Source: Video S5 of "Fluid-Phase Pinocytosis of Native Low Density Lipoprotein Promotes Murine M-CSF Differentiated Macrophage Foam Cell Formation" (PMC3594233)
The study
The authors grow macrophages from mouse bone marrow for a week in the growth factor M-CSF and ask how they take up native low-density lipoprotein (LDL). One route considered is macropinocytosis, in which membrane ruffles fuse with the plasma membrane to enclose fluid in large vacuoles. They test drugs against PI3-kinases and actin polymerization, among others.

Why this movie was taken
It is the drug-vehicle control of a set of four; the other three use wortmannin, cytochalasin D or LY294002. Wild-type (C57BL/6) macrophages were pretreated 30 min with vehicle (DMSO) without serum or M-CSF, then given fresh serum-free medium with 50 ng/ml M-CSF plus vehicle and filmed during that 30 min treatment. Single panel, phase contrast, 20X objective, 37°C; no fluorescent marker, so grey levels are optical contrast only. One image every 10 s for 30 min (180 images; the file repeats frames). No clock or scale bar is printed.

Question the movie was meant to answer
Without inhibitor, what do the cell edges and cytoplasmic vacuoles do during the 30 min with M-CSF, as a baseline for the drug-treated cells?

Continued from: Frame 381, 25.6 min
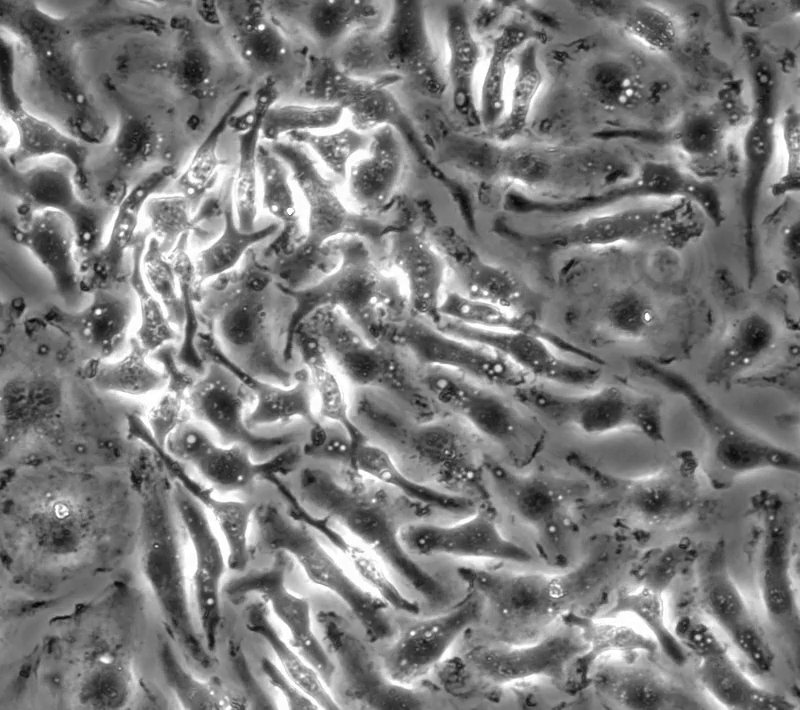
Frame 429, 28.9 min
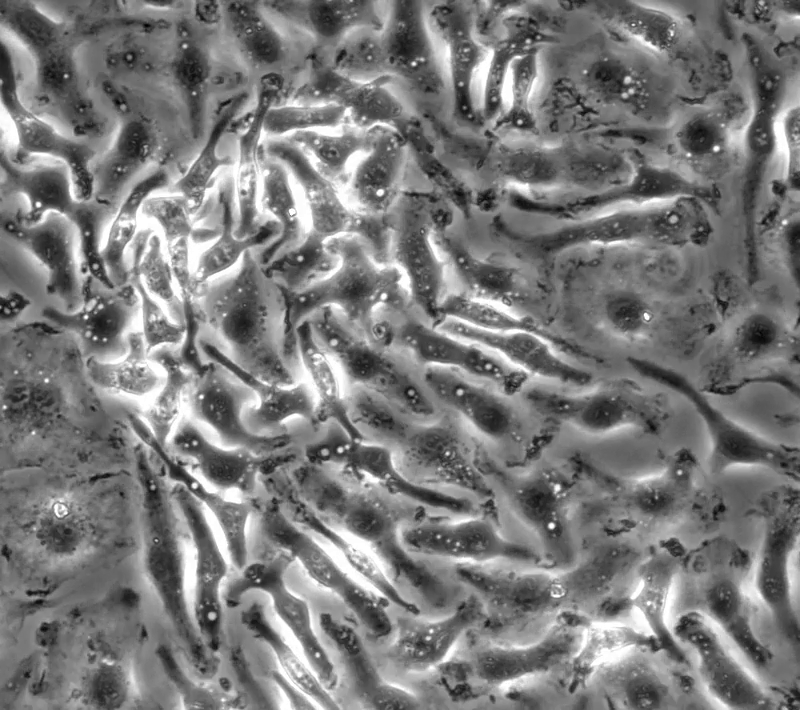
The macrophages are still cycling through ruffling and vacuole formation near the end of the M-CSF treatment. In a small, process-bearing cell at the crowd's lower side, crumpled folds and a dark-rimmed body at 25.6 to 26.2 min give way to a conspicuous vacuole by 26.7 min. It stays bright through 27.8 min, and only smaller bright vacuoles remain there at 28.9 min. Cup closure within a minute, then slower loss of water and membrane, fits again, though fission could contribute.

The broad, flat cell used repeatedly has become less productive: folds at its usual flank between 26.5 and 27.7 min subside and leave only small vesicles around the older vacuoles. From about 28.2 min it raises a chain of folds in its thin periphery, on the other side of the nucleus, so ruffling can shift to a new site.

The crowd's central broad cell forms another marginal ring by 27.8 min, then smooths without an obvious large vacuole, probably another unsealed cup. The irregular refractile bodies persist. Without inhibitor, then, the baseline is sustained, asynchronous ruffling with vacuole turnover; LDL itself is not visible here.

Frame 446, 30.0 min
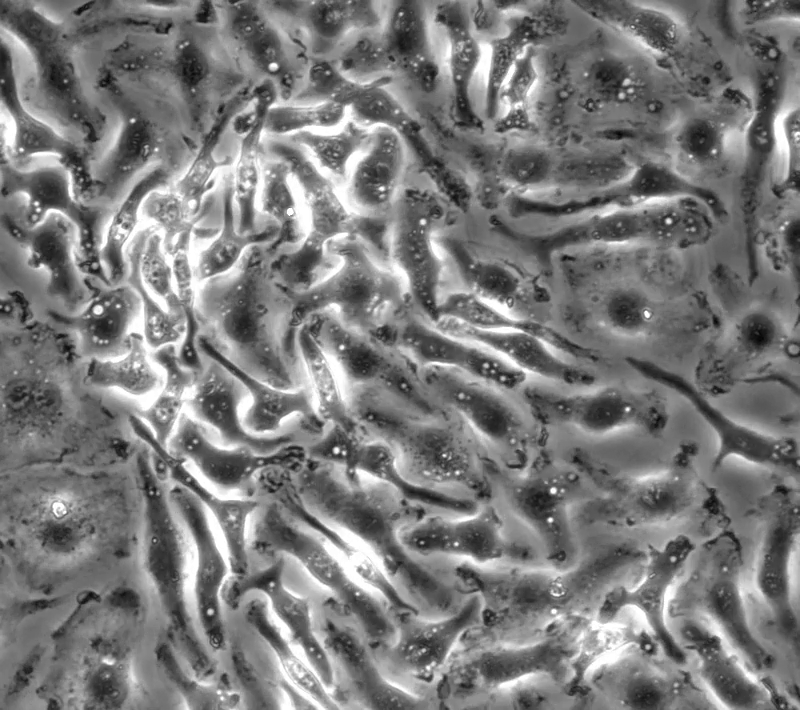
The macrophages are still building, closing and clearing ruffles as the 30 min of M-CSF ends; across the field, edge movement is about as fast as it was in the first minutes. In a cell at the crowd's outer edge, a few pale vesicles beside the nucleus give way to one larger bright vacuole, prominent by 29.6 to 30.0 min with smaller ones around it. Homotypic fusion fits best, although the merger itself is not resolved and swelling could contribute.

At the crowd's lower side, loose folds gather into a rounded, crumpled crown by 30.0 min, probably a new cup under assembly. In the broad, flat cell, the peripheral chain of folds largely subsides, leaving small bodies but no obvious large vacuole, so that site probably yielded little large-volume uptake. A dark ring appears instead at its earlier flank at about 29.3 min and tightens around a pale centre by 30.0 min, probably another cup closing.

The irregular refractile bodies again persist. The vehicle baseline is therefore continuous, local membrane turnover, against which loss of ruffles or new vacuoles under PI3-kinase or actin inhibitors could be judged.

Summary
Macrophages drink fluid by raising actin-rich ruffles that can close into macropinosomes, which then mature inside the cell. Other work places M-CSF signalling through CSF1R, PI3-kinase and Rac upstream (PMC4310286). Here folds were already present at 0.0 min and were reshaping by 1.3 min. From 2.0 to 3.2 min, one marginal fold rounded into a ring, shed pale vesicles and left a compact bright vacuole. Between 7.3 and 8.4 min, a dark-rimmed ring turned pale, moved inward and shrank into a compact bright vacuole. The clearest sequence came in a broad, flat cell: its chain of surface folds at 14.4 min became rings at 14.8 min, large pale vacuoles at 15.0 min and smaller perinuclear ones by 16.7 min. That cell formed large vacuoles in many rounds, among them near 6.6, 11.1, 12.3, 15.0, 18.7 and 22.4 min. Touching vacuoles became single ones near 1.6, 11.0 and 18.8 min, as homotypic fusion would produce. Some folds subsided without visible yield. Ruffling continued asynchronously to 30.0 min at a nearly constant pace, with at most a slight late fall in the number of large vacuoles.

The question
Without inhibitor, cell edges and upper surfaces ruffle locally throughout the 30 min, while vacuoles appear where ruffles close, move inward, merge and shrink. The movie answers this descriptive question clearly: 7.3 to 8.4 min and 14.4 to 16.7 min show the sequence best, and 22.8 to 30.0 min show it persisting. It only partly establishes the mechanism, because cup sealing is unresolved, merging is seen only in projection and no fluid tracer marks the vacuole contents. There is no recording before M-CSF, so the hormone's contribution cannot be separated from residual activity here. In the study's companion recordings of other fields, cells without M-CSF move their edges less and hold far fewer bright vacuoles than cells with it, and with cytochalasin D movement and vacuoles are lowest; this supports reading the bright vacuoles as mostly macropinosomes. LDL uptake and PI3-kinase or actin dependence cannot be judged from this movie alone.

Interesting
First, the broad, flat cell formed its largest vacuoles mostly on one flank, near 6.6, 11.1, 15.0, 18.7 and 22.4 min, roughly every four minutes with smaller ones between, and then made no comparable one to 30.0 min. A lasting local signalling patch or membrane recycling could favour reuse. The recurrence is secure, the regular spacing rests on one cell, and the cause is a guess. Imaging PIP3 and F-actin reporters with fluid dextran would test whether signalling persists between rounds.

Second, some ruffles rounded up and then vanished without a large vacuole, as near 10.0 and 24.7 min. They may be unsealed cups or may yield vesicles too small to see. I am moderately sure of the visible outcome. Membrane dye with pulsed dextran in fast three-dimensional imaging would distinguish these.

Third, a few irregular refractile bodies beside nuclei lasted from 0.0 to 30.0 min while round vacuoles turned over. They could be undigested material, lipid or crystals. Their persistence is clear, their identity unknown. Lysosomal, neutral-lipid and cholesterol stains, plus polarised light, would help identify them.

